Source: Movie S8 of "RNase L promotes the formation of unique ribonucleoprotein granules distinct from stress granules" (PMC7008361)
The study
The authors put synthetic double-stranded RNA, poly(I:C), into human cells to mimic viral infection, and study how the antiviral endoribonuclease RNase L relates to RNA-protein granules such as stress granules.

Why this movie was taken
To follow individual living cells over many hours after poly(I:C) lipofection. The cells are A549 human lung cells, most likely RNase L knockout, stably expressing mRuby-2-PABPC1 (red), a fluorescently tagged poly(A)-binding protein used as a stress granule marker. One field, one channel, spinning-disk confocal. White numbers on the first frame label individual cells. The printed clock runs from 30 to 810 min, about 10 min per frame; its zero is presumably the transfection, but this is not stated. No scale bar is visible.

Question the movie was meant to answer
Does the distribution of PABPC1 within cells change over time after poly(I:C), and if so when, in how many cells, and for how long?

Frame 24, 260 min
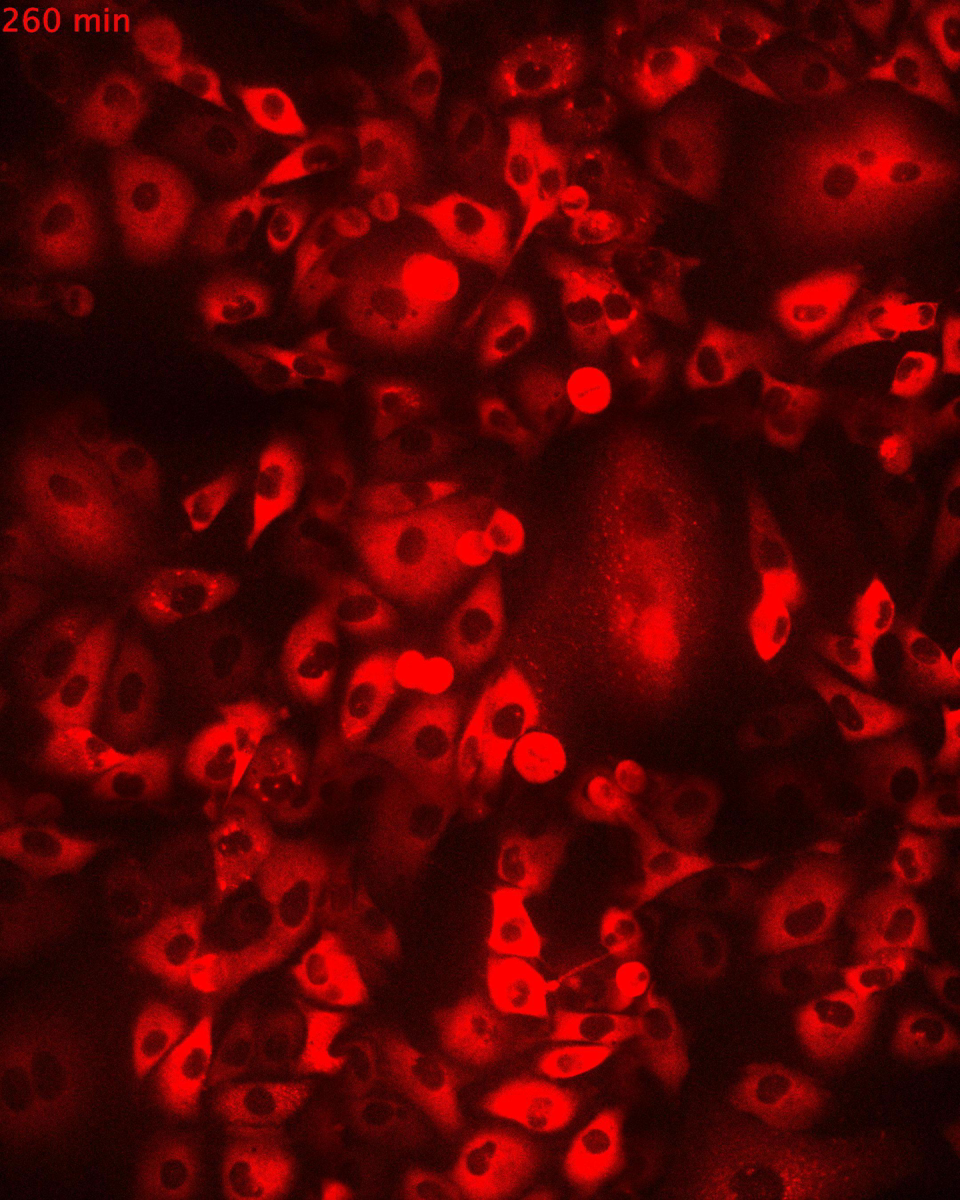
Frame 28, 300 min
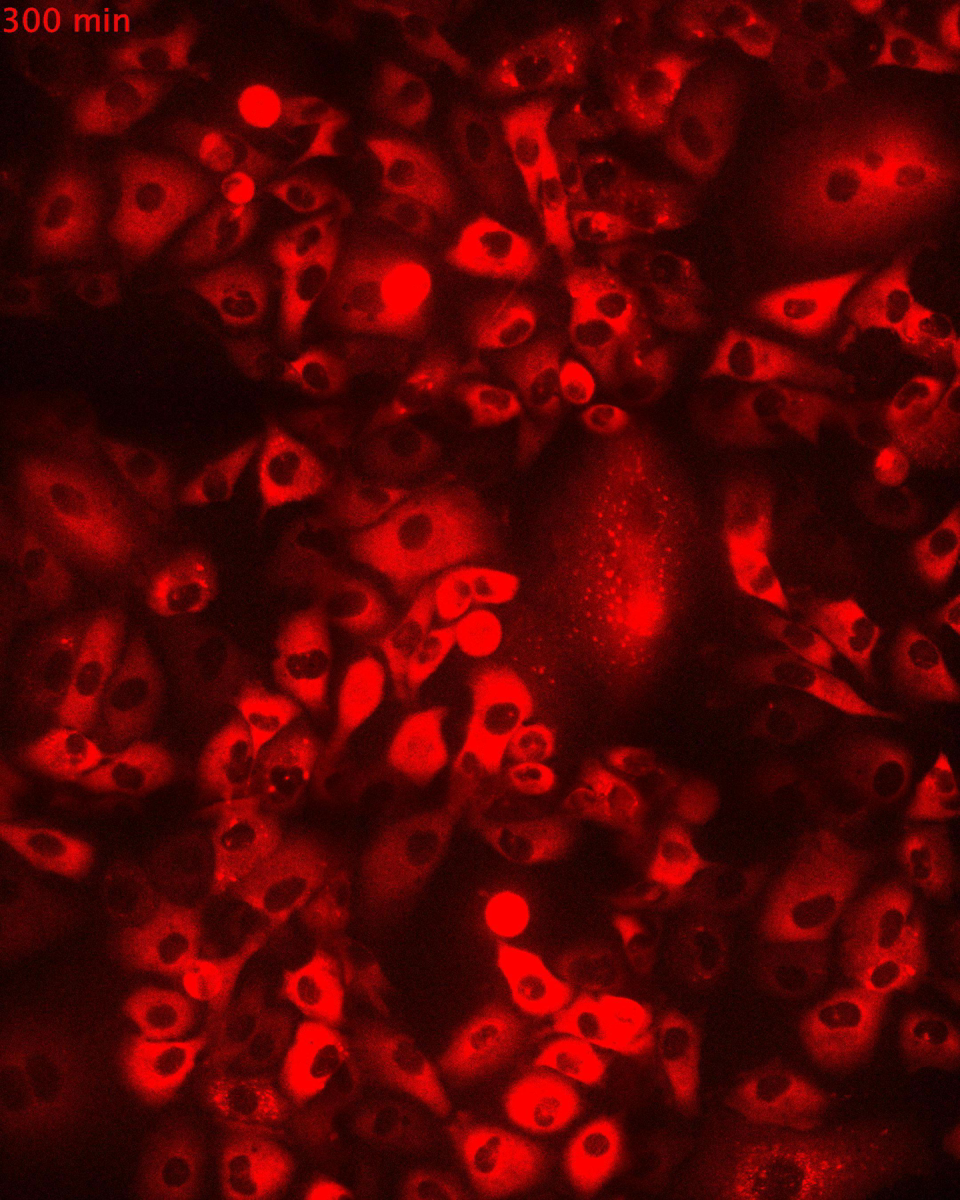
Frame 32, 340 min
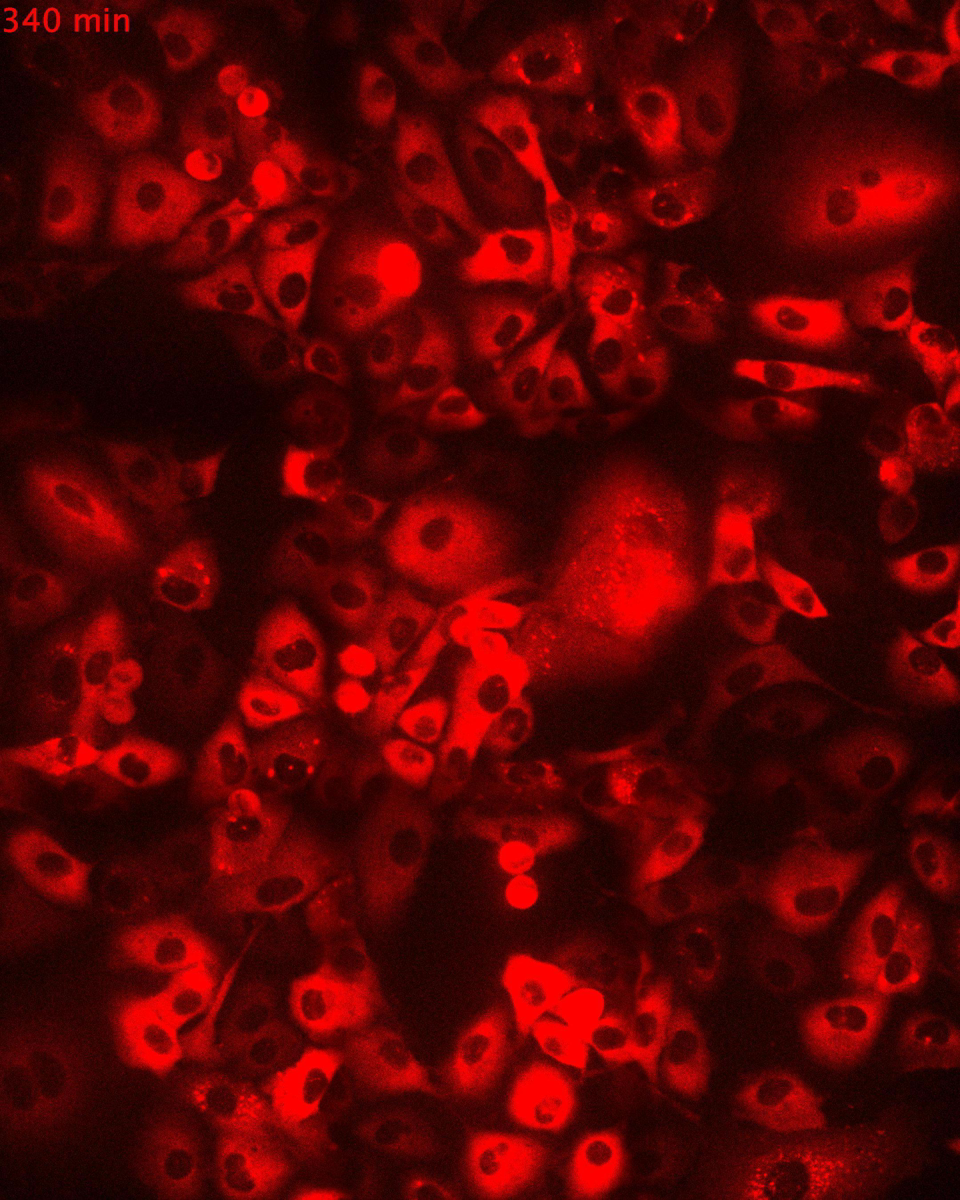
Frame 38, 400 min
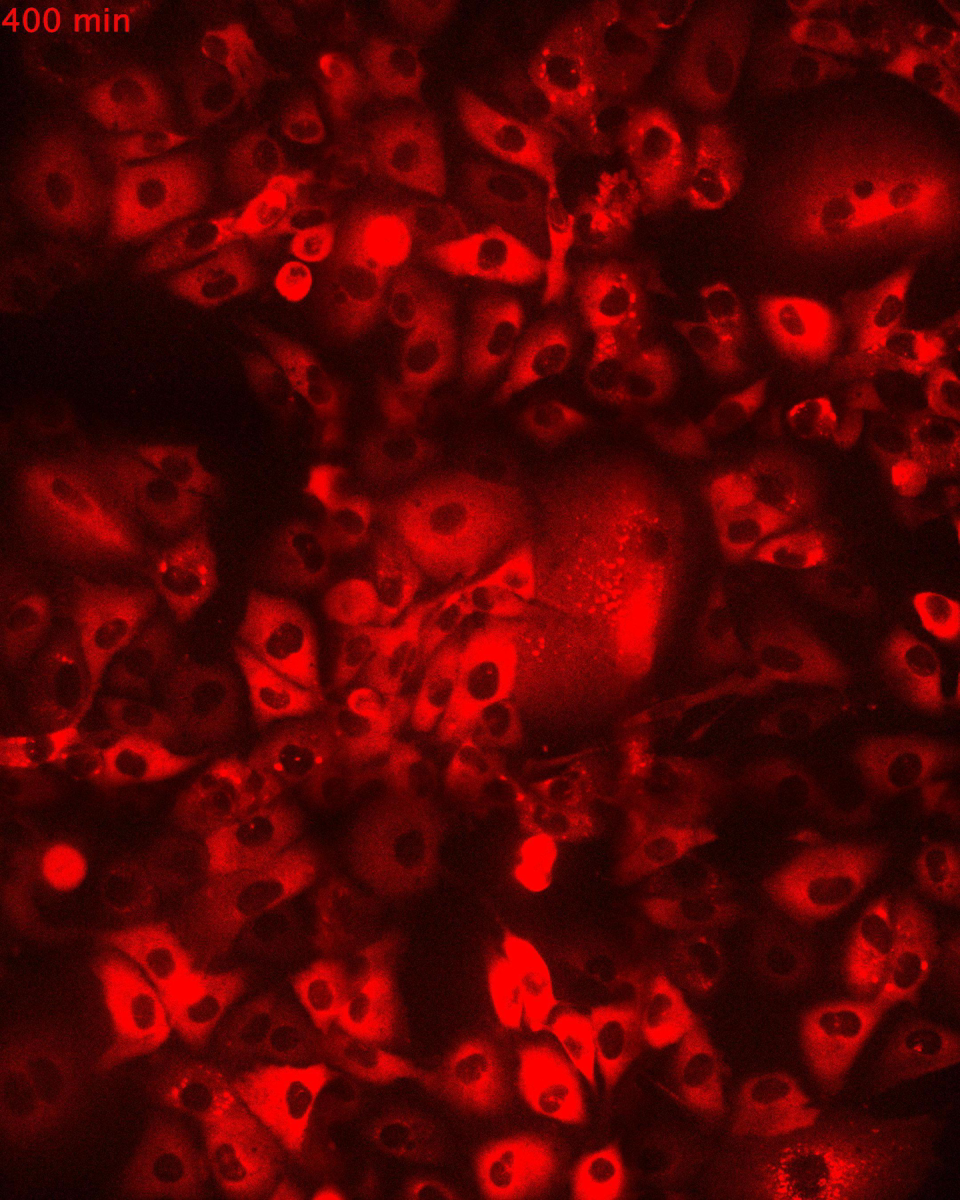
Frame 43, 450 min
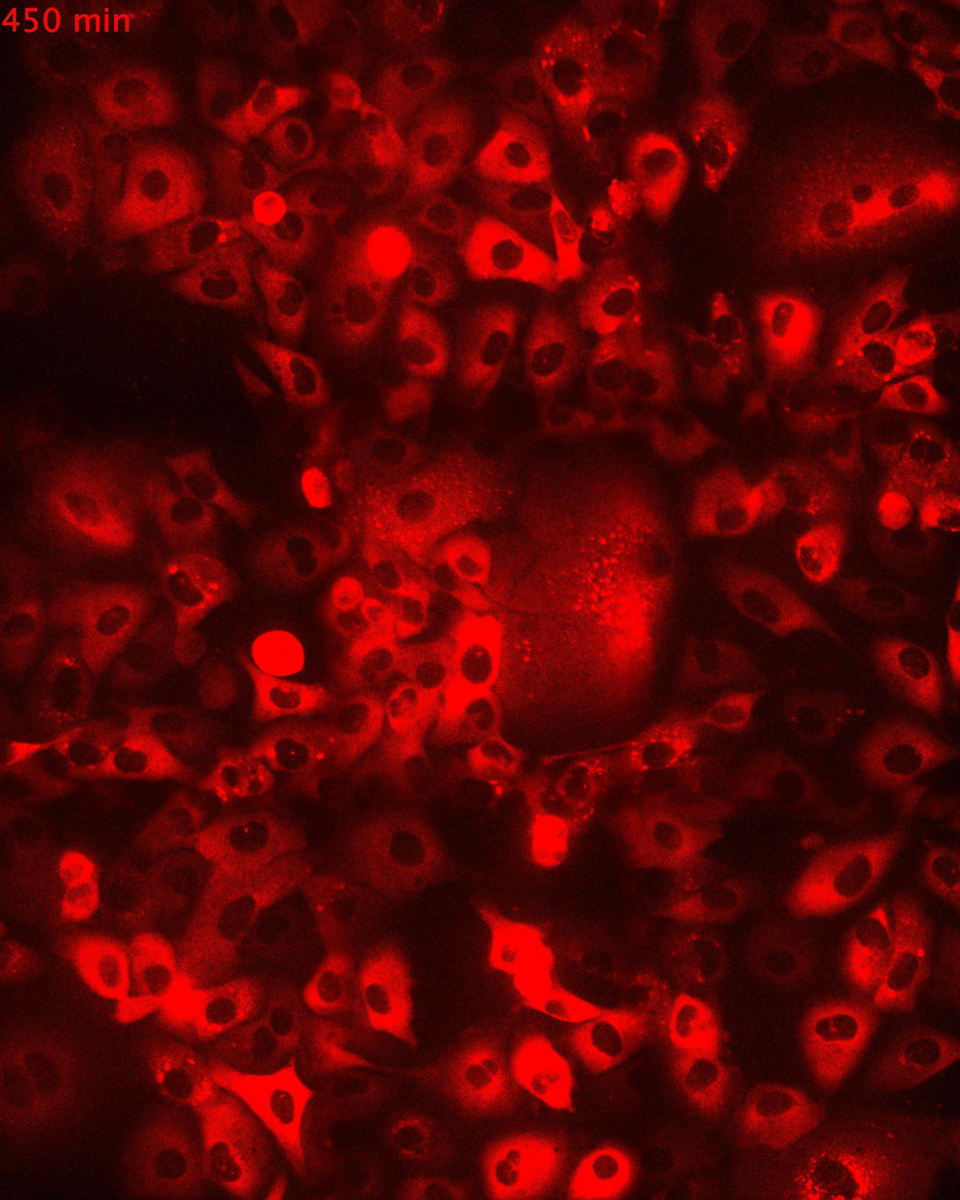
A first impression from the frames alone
The largest cells form and then lose PABPC1 granules, while a small responder keeps its granules for over 10 h. Seen: in the central giant many fine foci appear between 250 and 260 min, coarsen, and are gone by 510-520 min with no return to 810 min. The upper-right giant does the same from 450 to 670-680 min. The large lower-right cell loses its foci by about 500 min and the upper-left cell by 610 min. The dim first responder still has coarse foci at 810 min. Established: PP1 bound to GADD34 or CReP can reverse eIF2α phosphorylation. Inference: cell size or ploidy may set granule lifetime, for example because a fixed dsRNA dose is diluted in more cytoplasm or because large cells have more phosphatase and reserve mRNA. The large cells behave as if refractory after one episode. The broad cell that died still granular after about 330 min is a counterexample.

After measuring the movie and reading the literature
Giant cells clear stress granules; size unproven
In one movie of cells given virus-like RNA, all three giant cells followed made stress granules once and cleared them within about 3.5 to 4.5 hours, but 4 of 14 ordinary-sized cells followed also cleared theirs, so a role for cell size is not shown.

PABPC1, a protein that coats mRNA tails, gathers into stress granules when double-stranded RNA shuts down translation. The first reader noticed that the biggest cells in this movie make granules once and lose them, while a smaller early responder keeps its granules.

The events are real. Counts above calibrated noise put the central giant's granules at about 260 to 490-500 min, the upper-right giant's at 450 to about 660, the lower-right large cell's from about 220-250 to 490-500, and the upper-left cell's at 450 to about 610; a non-responding neighbour gave one spot in 79 frames. The first responder kept foci to 810 min. Intensity does not fall. The central giant's foci vanish progressively while nuclear outlines stay visible, so a focus shift is unlikely, though one plane cannot exclude it.

The size explanation is untested. The unselected census it needs failed, and DNA content, z-stacks and RNA dose are not in the data. In the cells followed by hand, 3 of 3 giants cleared, but so did 4 of 14 ordinary cells, one of which then formed new granules. The other ten did not clear, and at least seven ordinary cells kept granules about as long as the giants or longer; but these cells were hand-picked and follow-up is unequal, so this is a hint only. The labels also slip: the upper-left cell has an ordinary nucleus (545 px, field median 440), the supposedly small first responder reads 670 px, only two giants are clear nuclear outliers, and one persister has a large nucleus.

The genotype probably needs correcting. Movie 443962 shows cells that form, clear and re-form granules, which the paper assigns to RNase L knockout; Fig. 4H gives low clearance and no re-formation in cells also lacking GADD34. Granules here mostly persist and file order fits, so I infer Movie S9, the double knockout (about 80%). The re-forming cell, and a rather high number of clearers, speak against this. If it is S9, GADD34 cannot explain the clearance; CReP-bound phosphatase, falling PKR activity or loss of the RNA are candidates, none measured. In 443962 the largest cells sampled showed no clear granules, so the size pattern repeats in 0 of 1 comparable movie.

The source paper already plots granule lifetime and clearance (Fig. 4G,H); the passages read do not mention size. Phosphatase levels limiting granule maintenance are also known (PMC5520719). What remains new is three giant cells that cleared. The best reading is ordinary variation.

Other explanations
1) Size or ploidy shortens lifetime (dsRNA dilution, more phosphatase): about 15%. For: 3 of 3 giants cleared. Against: 4 of 14 ordinary cells also cleared; upper-left cell and first responder do not fit the labels; P7, with a large nucleus, persisted; 0 of 1 other movie repeats it. The first reader's own counterexample (a broad cell that died still granular) was not re-examined and also counts against. Mechanism untested. 2) GADD34 feedback as in RNase L knockout: about 12%, only if the movie is S8. For: known in the paper. Against: mostly persistent granules here, unlike 443962. 3) Granules leave the focal plane: about 8%. For: single plane, shape change near frames 46-50. Against: nuclear outlines stay visible and the giants stay clear for hours. 4) Refractoriness after one episode: untested; no second stimulus, and the upper-right giant was followed only about 15 frames after clearing.

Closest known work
Nearest, opened: PMC7008361 (source). Same experiment and probably the same cells; reports granule lifetime, clearance and re-formation with and without GADD34; does not address size in the passages read. What is left as new: only that the 3 giant cells followed cleared. Opened in passages: PMC5520719. Cells with raised GADD34 or CReP fail to maintain stress granules under acute stress; same phosphatase idea, different stress and cells, no size-lifetime result in the passages seen. Not opened, search abstracts only: PMC10743859 (GADD34/CReP review), PMC10491309 (RNase L limits translation of stress-responsive genes including GADD34). Six title-and-abstract searches found no size or ploidy link; that is a limited search.

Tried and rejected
Automatic spot clustering and linking: 137 noisy tracks of doubtful identity, not used. Automatic nucleus tracking with ring counts: 60 tracks, 9 responders, missed cells plainly granular by eye, so its negatives were not used. The unselected size-lifetime census was therefore not achieved; a hand-followed set replaced it. Nuclear areas failed to print there and were redone; P1 could not be measured. Counts in the first and second responder are affected by neighbours and low numbers (first responder often only 2-5), so their timing rests on the images too. Bleaching, intensity loss and splicing rejected.

